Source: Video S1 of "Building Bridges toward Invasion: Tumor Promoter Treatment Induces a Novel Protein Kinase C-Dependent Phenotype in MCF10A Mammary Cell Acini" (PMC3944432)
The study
The authors grow MCF10A cells, an immortalized but nontumorigenic human breast epithelial line, on Matrigel, where single cells develop into spheroid structures called acini. They add the tumor promoter TPA, which activates protein kinase C, and examine how the acini respond.

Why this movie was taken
It is the control for a matching movie of TPA-treated cultures. Acini were fed on day 4 after plating without TPA (vehicle, DMSO, only). Imaging is label-free phase contrast with a 10X objective at 37°C and 5% CO2, so there are no fluorescent markers; grey levels show only cell outlines and texture. Single panel, 144 frames, one every 10 min, starting about 1.5 h after vehicle addition and lasting about 24 h. The fields were recorded as z-stacks 25 µm apart, so some acini may be out of focus. No clock or scale bar is visible in the frames supplied.

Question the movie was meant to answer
Over about a day without TPA, what happens to the size, outline and position of individual acini, and how do neighbouring acini behave relative to each other?

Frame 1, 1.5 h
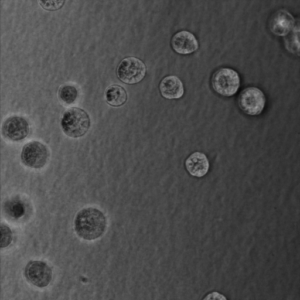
Each rounded body is an MCF10A acinus, a small ball of mammary epithelial cells that probably grew from one or a few cells over four days on Matrigel. In such cultures, E-cadherin junctions hold the cells together, while integrins on the outer cells bind laminin-rich matrix, giving a basal surface from which polarity develops. Cells divide during the first week, and the center usually hollows out later, partly through death of cells lacking matrix contact. Acini can also rotate coherently in this system. TPA, by activating protein kinase C, could alter adhesion, contractility and motility; this vehicle-only culture shows what acini do without that stimulus.

At 1.5 h the acini are compact and mostly separate, with smooth, near-circular boundaries that suggest cohesive outer cells under cortical tension. A few are slightly flattened or angular, but none has a clear multicellular protrusion or cells spreading away. Their different diameters probably reflect uneven founding and division. Several neighbors sit close together, including a nearly touching pair that keeps two distinct outlines; the pair at the upper right overlaps in projection, so contact is uncertain. Darker centers in some acini cannot establish lumens, because focus and illumination also change their texture.

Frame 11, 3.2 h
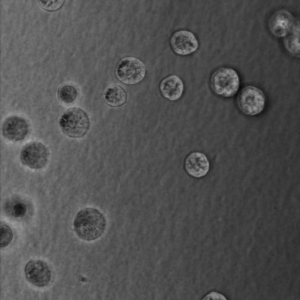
The acini remain cohesive and essentially in place, while their cells rearrange inside a stable boundary. The fine texture of several acini, including the large solitary one, changes from frame to frame without a matching change in outline. Cells shifting past one another or slight focal changes could do this.

The surface is also mobile. In the small acinus left of the close pair, the blunt lobe at its edge does not relax but shifts along the perimeter, from the lower right at 1.5 h to the bottom by 3.2 h, and the outline stays slightly angular. The texture inside does not turn with it, so a surface cell is probably moving or passing its bulge along the sheet; a tilt of the acinus in depth could look the same. The solitary acinus below becomes a little rounder, as cortical actomyosin tension and cell-cell adhesion would produce. Gains in diameter of 1-4% are too small to call growth in under two hours.

The close pair keeps two separate outlines, so proximity alone has not led to merging, and no acinus sends out cells.

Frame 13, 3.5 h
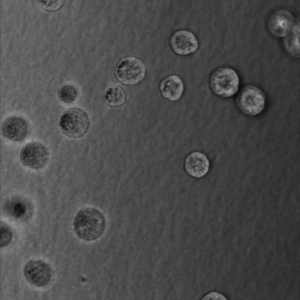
The cells at the acinus surface keep changing shape within minutes, while each acinus as a whole holds its place and size. The clearest case is again the small acinus left of the close pair: the lobe that has moved round to its lower end is now set off by a deeper notch on its lower left, and is about the width of one cell. The notch was barely marked at 3.2 h and is clear by 3.5 h.

A surface cell may be bulging as its cortex contracts, perhaps while rounding for mitosis, which fits a change over 10-20 min; but no chromosome plate or daughter pair is resolved. A groove between two cells coming into profile as the surface moves could look the same, and the steady travel of the lobe favors this a little. The lobe stays attached and blunt, so junctions appear to hold, and this is not invasion.

The close pair changes internal texture but keeps two outlines and its spacing, with no sign of merging.

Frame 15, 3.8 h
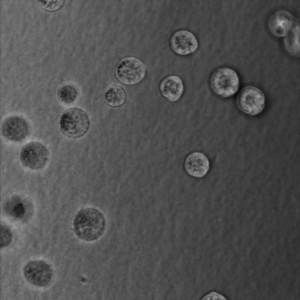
The acini keep reshaping at the level of single surface cells. In the small acinus left of the close pair, the notch beside the lobe becomes slightly shallower by 3.8 h while the lobe itself moves a little further round the lower end, leaving a blunt, tapered tip. The lobe neither detaches nor resolves into two daughters. A bulge that keeps its size while it travels favors a surface cell shifting within the sheet, or the whole surface turning, over mitotic rounding or a single passing contraction.

The lowest acinus on the left broadens slightly into an oval with little change in height, and the one cut off by the bottom edge becomes more peaked. These are probably local changes in cell shape and tension rather than growth, which needs hours of biosynthesis.

Positions barely change, and the close pair keeps two distinct outlines. So far, untreated acini show active surfaces without spreading or merging.

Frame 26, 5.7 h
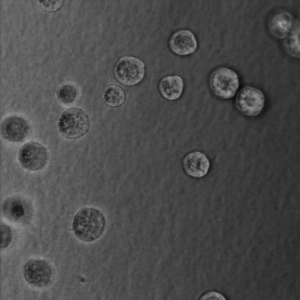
The small acinus left of the close pair begins to rotate as a whole. From about 4.0 h its inner texture turns clockwise as viewed, at roughly 40° per hour, so by 5.7 h it has turned some 70°; the topmost and left-hand acinus with dark granules show no such turn over the same time. The tapered lower end moves round the left side and fades from the outline, and a new shoulder comes into profile at the upper right by 5.7 h. Collective crawling of the outer cells on matrix probably drives the turn, while cell-cell junctions keep them moving together; such rotation is known from epithelial acini [PMC12714399]. It explains the changing bulges better than cells contracting by turns, although cells may also change shape. The peaked acinus at the bottom edge becomes rounder again.

In the solitary acinus below the pair, a dark central cleft becomes clearer, probably a boundary between cells coming into focus; it is not evidence of a lumen.

Several acini are now 4-8% wider than at 1.5 h, which could be early growth or a focus change. The close pair keeps its spacing and two outlines; the slight common shift is drift, not migration.

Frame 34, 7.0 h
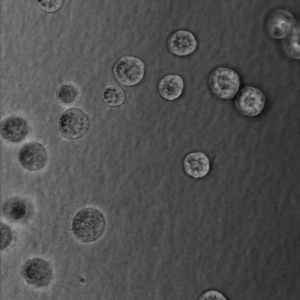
The small acinus left of the close pair keeps rotating clockwise, at roughly 40-60° per hour, and this carries its surface features out of profile. The notch and shoulder at its upper right move round to the right flank between 5.7 and 6.0 h, and the outline is nearly circular by 6.5 h; a low shoulder is back at the upper right by 7.0 h. A turning acinus accounts for this better than cells packing back under tension alone, though its fast-changing texture shows that cells also shift or pass out of focus. The topmost complete acinus, which does not rotate, loses its angular corners and settles into a smooth oval, so there cortical tension and adhesion probably do the smoothing.

The dark cleft in the solitary acinus below the pair breaks up into scattered texture as this acinus also starts to turn slowly, which argues against a lasting gap between cells. The right-hand acinus of the pair shows a clearer dark center within a brighter rim, perhaps cells arranging around a core, but focus could produce this and it does not establish a lumen.

The lowest left acinus looks slightly wider, within what focus could explain. The pair still keeps two outlines, and no cells spread outward.

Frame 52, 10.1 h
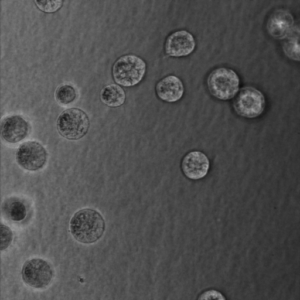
The topmost complete acinus starts to reach toward its large neighbor. A hair-thin line is just visible in the gap from about 8.0-8.3 h, before any point has formed; the acinus then draws out a corner where the line meets it, from about 9.1 h, sharpening by 10.1 h, when the line runs most of the way across. The line could be a slender protrusion or a matrix fiber being pulled, and the corner probably forms along it because surface cells grip it. No cell leaves.

Most acini keep growing while staying cohesive. Several are about 4-6% wider than at 7.0 h, continuing a slow gain that began earlier; cell growth and division probably explain it, with slight defocus possible. By about 8.5-10 h the large acinus and the small one below it have met, and the close pair's gap also closes, in both cases by expansion with centers nearly fixed.

The solitary acinus below the pair turns clockwise at about 50° per hour until 8.5 h, then slows. In the small acinus left of the pair, still turning slowly, a dark spot in a bright patch near the right flank at 8.2-8.5 h moves inward and disperses, more like a boundary carried round than a dying cell.

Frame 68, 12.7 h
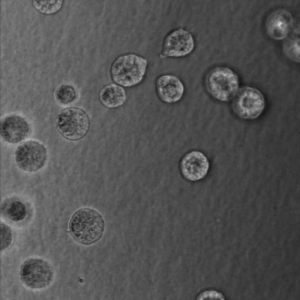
Two neighboring acini now polarize toward each other along the line that already spans their gap. In the topmost complete acinus, the corner seen at 10.1 h narrows into a thin process with a small blunt tip, while the large acinus below and to its left raises a corner that is clear by about 11.4-12 h and sharply peaked by 12.7 h, facing the line. The tips draw nearer, but the acinar centers approach by only about 1%.

Because the thin line came before both points, chance alignment is unlikely. Surface cells probably extend actin-rich protrusions along it and pull through integrins, whether it is a matrix fiber or a first protrusion; MCF10A cells reorient collagen fibers around them in other gels [PMC3972096], but the make-up of this line is unknown. The topmost acinus also raises a small second peak facing away, with fine hair-like strands from about 12 h, perhaps a second anchorage.

Protrusion therefore does not require TPA, although no cell leaves. The small acinus left of the pair reverses its slow turn over this period, so its rotation is not fixed in direction. The close pair stays in apparent contact with two outlines, and growth elsewhere is a few percent.

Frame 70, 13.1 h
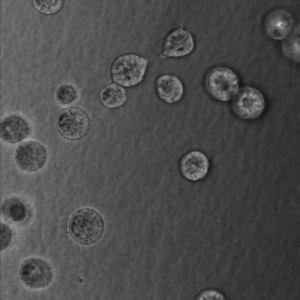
The two acini that polarized toward each other now hold that shape without closing the gap. Over these 20 minutes the thin process of the topmost complete acinus and the facing peak of its large neighbor keep their length and separation. A stable point suggests that protrusion and matrix adhesion are balanced by cortical tension and cell-cell adhesion, but traction between the two acini is still unproven, since neither body moves closer.

Inside other acini, cells rearrange faster than the outlines change. In the small acinus left of the close pair, curved bright bands appear along the lower right flank by 13.1 h and the lower end tapers slightly, probably as surface cells flatten or shift, though a small turn of the acinus could do the same. The lowest left acinus gains a dark patch off-center, which could be a rounded or dying cell, or a focus change; no division is resolved.

The close pair keeps its spacing and two outlines, so contact has not yet become fusion.

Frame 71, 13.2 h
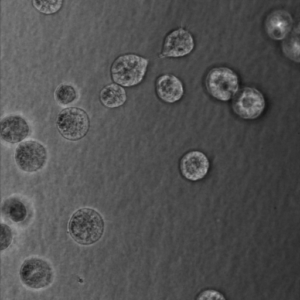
The acini keep their shape and position over these ten minutes while their interiors continue to shift. The two that polarized toward each other still hold facing points across an open gap, so their surface protrusions remain anchored, with no sign yet that they draw the bodies together.

In the lowest left acinus, the off-center dark patch largely fades into a diffuse texture beside a paler band. Loss this quickly makes a dying cell less likely than cells shifting in depth or a small focus change. By contrast, the acinus below the smallest complete one keeps a cluster of dark granular spots on the same upper-left flank, which argues against a large turn of that acinus in this interval, though slow rotation remains possible. The spots could be dense vesicles or cell debris, but phase contrast cannot identify them.

The close pair keeps two outlines, and no cells spread outward.

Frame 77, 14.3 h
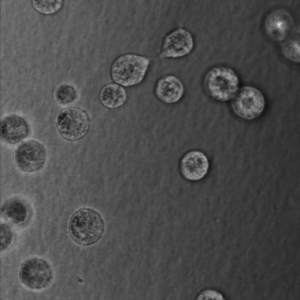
Cells in the left member of the close pair reorganize into a more continuous rim around its dark center. At 13.2 h a dark channel runs from that center to the flank facing its partner; a rounded, cell-sized body stands out there at 13.4-13.6 h, then blends into the rim, which by 14.3 h forms a nearly closed ring of bright, cell-sized blocks. A cell probably rounded up and repacked, perhaps around division, but no daughters are resolved. The ring fits cells ordering around a core, though phase contrast cannot show whether it is hollow. Both outlines persist.

The small acinus beside them changes from a slightly angular oval to a near circle, again consistent with cortical tension and adhesion.

The two polarized acini keep their facing points. The topmost one's process loses its blunt tip and blends into a straighter-sided cone, suggesting tension along that axis, and their centers come 1-2% closer in this hour, about 6% in all since 7.0 h. Their far edges stay put, so each body extends toward the other rather than migrating.

The dark granules in the acinus below the smallest complete one stay on the same flank for another hour, further evidence against large, sustained rotation there.

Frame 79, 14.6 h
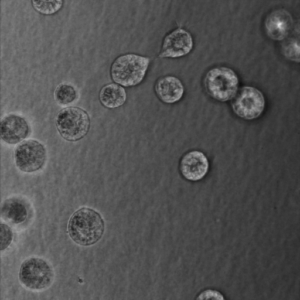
The two facing acini hold their polarized shape, and the topmost one probably bears on matrix in two directions. Its cone still points at the large neighbor, with a faint, thin line ahead of the tip that partly crosses the gap by 14.6 h, along the path marked by the fainter line hours ago. The fine hair-like strands at its small second peak, present since about 12 h, now fan out more clearly. These could be slender actin-rich protrusions or Matrigel strands pulled taut by integrin-anchored cells; phase contrast cannot separate the two. A second site of attachment would help explain why the body is drawn into points while it moves so little, and over these 20 minutes the acini come no closer within measurement error.

In the small acinus left of the close pair, a curved dark boundary appears beside a smoother patch at 14.4 h and breaks up by 14.6 h, while the outline stays nearly round. Its cells probably shift past one another or in depth; no division is resolved.

The left member of the pair keeps its bright rim and dark center, so that arrangement is not momentary. Both outlines persist.

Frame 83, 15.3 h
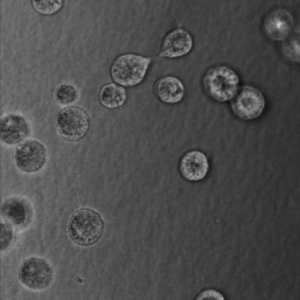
The link between the two polarized acini is now well resolved. The faint line ahead of the topmost acinus's cone thickens into a nearly continuous strand to its neighbor's peak by 15.3 h, while the strands at its second peak persist. A fainter line crossed most of this gap by 10 h, so the strand has probably been reinforced, by cell extensions or by a matrix fiber pulled taut, and not newly made. Either could transmit integrin-based pulling; the centers approach by only about 1% more, so adhesion elsewhere and each acinus's cohesion probably resist it.

The small acinus left of the close pair turns clockwise again, at roughly 30° per hour, within a nearly unchanged outline. Curved boundaries appear by 14.9 h and, by 15.1-15.3 h, a dark crescent sets off a rounded, roughly cell-sized profile near the right flank. A cell may be rounding or slipping past its neighbors as the acinus turns; neither division nor death is resolved.

The close pair's right member loses contrast between core and rim, so its earlier dark center was not a stable sign of a lumen. The left member keeps its ring, and the pair remains unmerged.

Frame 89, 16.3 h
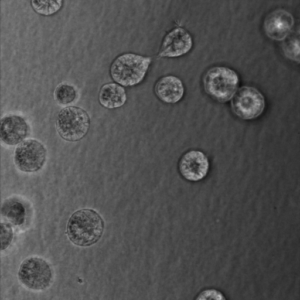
The two polarized acini keep their probable link for another hour without drawing together. Their points stay aligned across the same narrow gap, with only faint strands between them, so any pulling remains balanced by anchorage and cohesion. The topmost acinus still carries a second attachment: its other peak looks slightly sharper and its hair-like strands spread into a small tuft by 16.3 h, probably fine protrusions or matrix fibers under tension.

In the small acinus left of the close pair, the dark crescent and curved bands break up from about 15.8 h, leaving fine granular texture in a nearly round outline. The set-off cell probably repacked among its neighbors or moved in depth; no daughters or debris appear.

The left member of the pair loses its blocky bright ring over the same period, while the right member's dark center sharpens again. That ring lasted over an hour, but it was not a settled architecture, and focus may contribute. The pair remains in apparent contact, unmerged.

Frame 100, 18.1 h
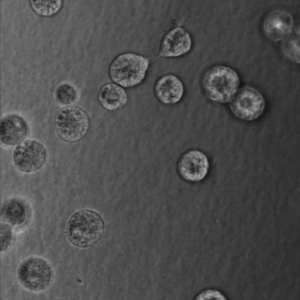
The two polarized acini partly retract their facing points while staying linked. From about 17.3 h the large acinus's peak blunts and the topmost one's cone shortens slightly, and a thin strand is now clearly resolved across the slightly wider gap. The surface cells probably pull back under cortical tension, leaving a tether of protrusion or matrix fiber. This weakens the idea that the link is drawing the bodies together. The topmost acinus keeps its tuft at the second peak, so attachment there probably persists.

The small acinus touching the large one becomes angular and, by 17.8-18.1 h, carries a smooth, cell-sized bulge on its free lower flank. A surface cell is probably rounding or shifting; no division is resolved.

In the small acinus left of the close pair, cells form a bright rim around a dark center by 17.3-17.8 h, then return to mixed texture by 18.1 h, again showing that such centers are not reliable lumens. The close pair's contact looks a little broader, perhaps from growth or focus, but two bodies remain distinct.

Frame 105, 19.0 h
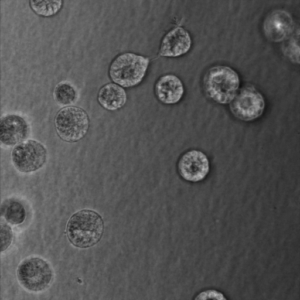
The linked acini now hold a steady, tethered state instead of continuing to retract. The thin strand persists across an almost unchanged gap, and the large acinus's peak sharpens slightly again by 19.0 h, so its earlier blunting was not the start of release. Contraction and renewed protrusion probably alternate at this tip while adhesion to its neighbor or to shared matrix holds. The topmost acinus keeps its opposite tuft, and the bodies still do not converge.

In the small acinus touching the large one, the smooth flank bulge shrinks from about 18.3 h and is gone by 19.0 h, leaving a rounder outline. No detached cell or daughter pair appears, which favors a surface cell repacking into the cohesive sheet, although a division out of focus could be missed.

The left member of the close pair becomes lobed along its lower edge beside the contact, probably as surface cells bulge there. Its partner's body remains distinct, so local remodeling at the contact has not become fusion.

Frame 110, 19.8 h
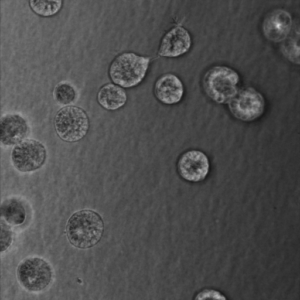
The cells of the left member of the close pair remodel the rim facing its partner. That rim is still nearly continuous at 19.1 h. A notch appears there by 19.5 h, and by 19.8 h the bright rim is C-shaped, opening toward the partner between a blunt lobe and a small rounded, cell-sized bulge. A dark channel opened on the same flank near 13.2 h and closed within the hour, so this looks like the same kind of local rearrangement on a larger scale. Cells at the contact are probably rounding or loosening from their own rim; a turn in depth could look similar. The partner's facing edge becomes harder to trace just where the bulge overlaps it, but both bodies and the waist between them remain, so nothing yet shows the two acini joining.

The tethered acini keep their strand and tuft, with the points perhaps slightly extended, but their bodies come no closer.

In the small acinus left of the pair, a smooth bright rim around a dark core peaks at 19.6 h and is partly broken up by 19.8 h, another transient rearrangement.

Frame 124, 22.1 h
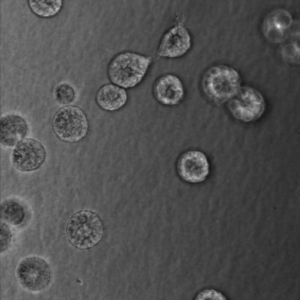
The cells of the close pair close the opening and restore the boundary between the two acini. In the left member, cell-sized bodies fill the open side of the C-shaped rim by 20.6-21.0 h, and by 22.1 h a nearly continuous bright rim again surrounds a dark center, with a rounder outline. Meanwhile the right member's rim opens on its lower-left flank, where large rounded, cell-sized bodies stand out at 21.8-22.1 h. Such openings therefore occur in both members and away from the partner too, which fits surface cells rounding and repacking within their own acinus, perhaps around division, though no daughters are resolved. The waist remains distinct.

The tethered acini keep their strand, and their points extend slightly, narrowing the gap while the bodies stay in place. Renewed protrusion explains this better than whole-acinus migration. The topmost acinus's tuft also persists, probably providing opposing anchorage.

The small acinus left of the pair and the solitary one below it both turn clockwise at about 25-30° per hour within stable outlines. In the small one a dark core at 20.1 h gives way to an off-center cleft by 22.1 h, so its cells also rearrange as it turns.

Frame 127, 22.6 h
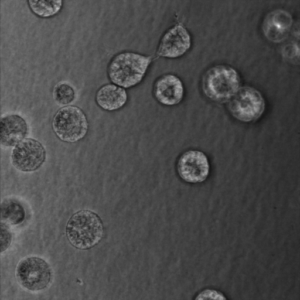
The acini hold their shape and spacing over this half hour, while cells keep repacking inside them. In the close pair, the left member keeps its rebuilt rim around a dark center, and the small bump on its lower edge beside the contact flattens by 22.6 h. This supports restored cohesion at that surface, probably through cortical tension and cadherin junctions, although a focus change could soften the bump too. The waist remains, so the pair is still unmerged.

In the small acinus left of the pair, the off-center cleft gives way to a compact, angular dark core within a nearly unchanged outline. Cells probably shift around it; such cores have come and gone too often here to mark a stable lumen.

The tethered acini keep their strand and gap. The topmost one's tuft looks sparser, perhaps as fine protrusions retract or fibers leave focus, yet its peak does not recoil, so some anchorage probably remains.

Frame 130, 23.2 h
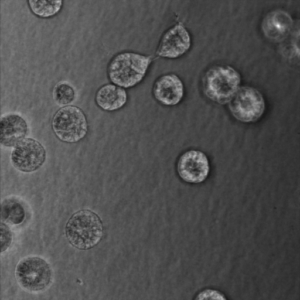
The large tethered acinus now shows how its cells are arranged behind the peak. A thin boundary, faint at 22.6 h, is clear by 23.0-23.2 h and sets off a smooth, wedge-shaped region leading to the tip. This is probably one or a few elongated surface cells bordering the rest of the acinus, which would fit local cells making the protrusion while junctions keep them in the group; a small focus change could also reveal the border. The strand and gap hold, so any pulling still moves neither body.

In the small acinus left of the close pair, the dark core spreads, sits off-center by 23.0 h and becomes angular again by 23.2 h, while the outline stays nearly round. Its cells are still rearranging, with no lasting lumen. The pair's left member keeps its rim and dark center, and the waist remains, further supporting contact without fusion.

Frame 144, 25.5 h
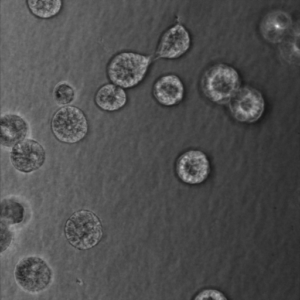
The acini end the day as separate, cohesive bodies whose cells are still repacking. In the left member of the close pair, a rounded, cell-sized body brightens on the rim at 24.0-24.3 h as the rim opens toward the partner. By 25.2-25.5 h the body has blended in and the ring is nearly closed again. A cell probably rounded up and reintegrated, though division or a shift in depth is possible. This repeats the earlier opening and rebuilding, and the waist persists, so hours of contact have not produced fusion.

The small acinus beside the pair still turns clockwise, at about 30° per hour. It notches at the lower left at 24.7 h and ends slightly angular, with a bright rim and a broad dark core. The pair's right member and the solitary acinus below also show dark centers at 25.5 h; cells may be ordering around a core, but lumens remain unproven.

The wedge boundary in the large tethered acinus fades after 23.5 h, so it was not a stable compartment. The strand and opposing tuft persist, and the linked centers end about 9% closer than at 1.5 h while their far edges have hardly moved: untreated acini can protrude, link and lean toward each other, yet as bodies they barely migrate.

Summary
MCF10A acini behave as cohesive epithelial balls. Cadherin junctions and cortical actomyosin probably hold them round, while integrins anchor their outer cells to Matrigel. At 1.5 h they are compact and mostly separate.

They grow slowly from the start: most measurable acini are a few percent wider by 7.0 h and roughly 15-30% wider by 25.5 h. If they grow equally in depth, this means about 1.5 to just over 2 times the volume, near one cell doubling, although focus may add to it. The large upper-left acinus and the small one below it meet by about 10 h through enlargement.

Two acini rotate: the small one left of the close pair, mostly clockwise but with a reversal near 10-14 h, and the solitary one below, clockwise. Both turn intermittently, at up to about 50° per hour or slightly more. Much of the early bulging and texture change comes from this. Others, including the topmost acinus and the one with dark granules, hardly turn.

Two acini polarize toward each other along a hair-thin line first visible near 8 h; points form from 9-13 h and a clear strand links them by 15.3 h. Their points partly retract near 18 h and extend again later. Their centers end about 9% closer, mostly by 16 h. The close pair opens and rebuilds its rims without fusing.

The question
Without TPA, acini enlarge, mostly keep smooth, near-round outlines, and hold position apart from a slight shared drift (compare 1.5, 14.3 and 25.5 h). Neighbors that touch do so by growing: the close pair's center spacing changes by only about 5%, and its waist persists at 14.3, 19.0 and 25.5 h; the large acinus and the small one below it end about a tenth further apart, as if pushing on each other. The exception is the linked pair, which becomes pointed and approaches modestly while its far edges stay put. No cell is seen leaving an acinus.

The movie answers clearly that acini here neither scatter nor migrate far, and shows no established fusion. It answers only partly on size, because focus varies, and on contact, because overlap in depth is unresolved. It cannot show TPA's effect by itself; in the matching TPA movie many acini grow spikes and several groups join through strands, so what is one link here is common there.

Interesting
1. *Linked acini.* A thin line precedes both facing points, then a strand and an opposing tuft follow, suggesting mechanical communication through matrix or protrusions. I am confident of the order and appearance, but not of the composition or force. Labeled actin and collagen or laminin, traction imaging, and laser cutting of the strand would test it; recoil would show tension.

2. *Some acini rotate, others do not.* Two round, isolated acini turn, while the linked acini do not. Collective crawling of outer cells probably drives the turn, as in other epithelial acini [PMC12714399], and attachments such as the strand may brake it. Confidence is good that they turn, low on why only some do. Confocal tracking of labeled nuclei, before and after cutting the strand, would test it.

3. *Contact without fusion.* The left member of the close pair opens its rim toward its partner near 13, 19.8 and 24 h, then closes it, and the right member does so on another flank near 22 h. Cells rounding to divide could explain this, and basement membrane between the acini may block joining. Dark cores also come and go and do not prove lumens. Confidence is moderate that the rims change, low on cause. Confocal imaging of nuclei, E-cadherin, laminin and an apical marker such as GM130, with local laminin digestion, would test it.

